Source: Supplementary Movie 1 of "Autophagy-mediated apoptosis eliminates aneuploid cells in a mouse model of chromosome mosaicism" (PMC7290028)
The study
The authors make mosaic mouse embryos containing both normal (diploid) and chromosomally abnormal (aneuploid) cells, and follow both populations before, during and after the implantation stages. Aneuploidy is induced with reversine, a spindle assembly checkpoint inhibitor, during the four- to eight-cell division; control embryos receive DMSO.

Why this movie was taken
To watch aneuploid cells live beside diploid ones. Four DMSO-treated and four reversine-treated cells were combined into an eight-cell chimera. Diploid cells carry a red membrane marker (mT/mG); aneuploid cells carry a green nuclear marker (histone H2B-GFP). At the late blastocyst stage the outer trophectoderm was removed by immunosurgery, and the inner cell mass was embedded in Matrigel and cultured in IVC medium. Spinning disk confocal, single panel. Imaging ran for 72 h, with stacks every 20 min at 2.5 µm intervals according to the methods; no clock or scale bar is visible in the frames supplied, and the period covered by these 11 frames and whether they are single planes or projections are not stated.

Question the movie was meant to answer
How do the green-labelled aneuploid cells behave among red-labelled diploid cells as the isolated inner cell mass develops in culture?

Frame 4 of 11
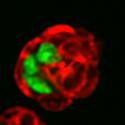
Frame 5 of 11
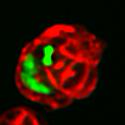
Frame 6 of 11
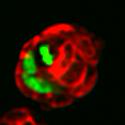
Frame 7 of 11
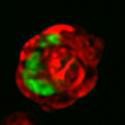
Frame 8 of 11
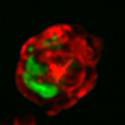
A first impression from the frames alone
Aneuploid cell appears to be lost during or just after a mitosis, rather than from interphase. Seen: a large mottled H2B-GFP nucleus (frame 4) becomes an intense condensed bar flanked by chromatin-free cytoplasm (5-6), then two unequal bodies (7), small dim pieces (8) and a trace (9). Known: missegregated cells can die in mitosis or soon afterwards. Inference: a further division, days after the reversine division, may trigger removal. The background predicts death but does not link it to mitosis. One cell cannot establish the link, and a daughter leaving the plane would mimic part of the loss.

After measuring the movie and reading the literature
Abnormal embryo cell falls apart near cell division
In two of the three filmed examples of a dying chromosomally abnormal cell in mosaic mouse embryos, the chromatin took a shape like chromosomes lined up for division and was in fragments by the next image; whether division caused the death was not tested.

The missing tests come first. No movie here has DMSO-treated H2B-GFP cells, a spindle or caspase marker, or full depth, and none blocks division. Cause cannot be tested.

What is seen in Movie 1 is one abnormal (green) inner cell going from a round nucleus to a bar, then pieces, then almost nothing. From frame 4 to 5 the green area shrinks from 240 to 163 pixels and brightens; the bar lasts through frame 6. Its surround is nearly free of green. Two unequal bodies remain in frame 7 and small spots in frame 8, while another green cell stays bright. Focus shifts meanwhile, but the target loses far more than its neighbour.

The bar looks like chromosomes lined up for division, seen side-on. That is inference. In Movie 2 the dying cell forms a ring with projections, the same arrangement seen end-on, one frame before round pieces. Movie 3's cell does not show a clear plate. The count is therefore two of three featured deaths, all chosen by the authors as examples. One edge cell in Movie 2 probably divides and survives, though it touches a neighbour and could not be tracked uniquely.

Some measurements go against this reading. Green drops by 25-38% on condensing at three thresholds and by about a third in Movie 2. The bar has a waist, and it turns between frames. The later bodies both lie above the bar's centre, unlike a symmetric division.

The paper shows these frames in Figure 2 as nuclear condensation and apoptosis. A reviewer thought the Figure 2A cell might be dividing and leaving the plane; the authors replied that the pieces are too small and added planes. Those planes show beads and no daughter-sized nucleus. My reading is that the cell was probably dividing and probably died: 65%, against 20% for interphase apoptosis and 15% for a division lost from view.

The nearest paper opened tracked the same model and found more apoptosis in abnormal inner cells, with sisters tending to die together. That suggests many deaths follow completed divisions, so I give a causal role for mitosis 12%. Rapid death in stalled division is known in human stem cells (abstract only). What is left as new is two filmed cells that look mitotic just before fragmenting. Scoring the original stacks, treated and control, for whether each death begins from a round nucleus or from aligned chromosomes would settle it.

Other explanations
1) Interphase apoptosis with pyknotic chromatin, the authors' reading. About 20%. For: fragments follow directly; green signal drops on condensing; Movie 3's object is compact without a plate. Against: straight bar of 2.1-2.4:1 over two frames in a clear cell, and the ring in Movie 2.
2) Normal division with daughters leaving the plane. About 15%. For: a reviewer raised it; focus shifts after frame 6; bodies lie across the bar. Against: beads multiply in three published planes with no daughter-sized nucleus.
3) Coincidence: frequent division means a cell dying for another reason may be caught in mitosis. Compatible with the best explanation and the main rival to the causal claim; 2 chosen cells cannot exclude it.
4) Light or culture damage killing dividing cells regardless of karyotype: not testable without DMSO H2B-GFP movies.

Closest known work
Nearest opened: PMC4820631, same reversine model with H2B-GFP tracking; apoptosis in 41.4% of abnormal against 19.5% of control ICM cells. Same: aneuploid ICM cells die by apoptosis. Differs: passages read do not time death against mitosis. It also speaks against a general rule: both sisters died in 13.3% of pairs against 5.6% expected, so many deaths follow completed divisions. What is left as new: 2 filmed cells that look mitotic in the frame before they fragment.
PMC6411485 (abstract only): prometaphase arrest gives very rapid apoptosis in human pluripotent cells; same kind of event, but human, cultured and arrested.
PMC7618924 (opened): mouse blastocyst mitosis about 50 min; cells with mitotic errors stayed viable in the (human) cases described, mainly trophectoderm. Speaks against death being the usual outcome.
PMC12520657 (opened): related mosaics; no timing against mitosis in passages read.
PMC4725202 (opened): H2B-tracked ES cells die by nuclear fragmentation; not tied to mitosis in passages read.
PMC4946878, PMC11839934 (abstracts only): long mitosis leads to p53-dependent arrest or death afterwards, in descendants.

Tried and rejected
Drift, repeated consecutive frames and general bleaching: rejected. Focus change: real, judged insufficient alone. A daughter merging into the neighbouring green nucleus: no gain seen, it falls from 35.7k to 29.1k at frame 7, though focus loss could hide a gain. Movie 3 as a third example: rejected as ambiguous. Movie 2 edge cell as proof of a surviving division: downgraded to probable, because the ring in frame 17 touches another nucleus, the two rods in frame 18 are not uniquely tracked, and signal in the crop falls from 60k to 46k. Ten literature searches (an earlier draft wrongly said seven) found no paper timing these deaths against mitosis; they cover only titles and abstracts of open papers.

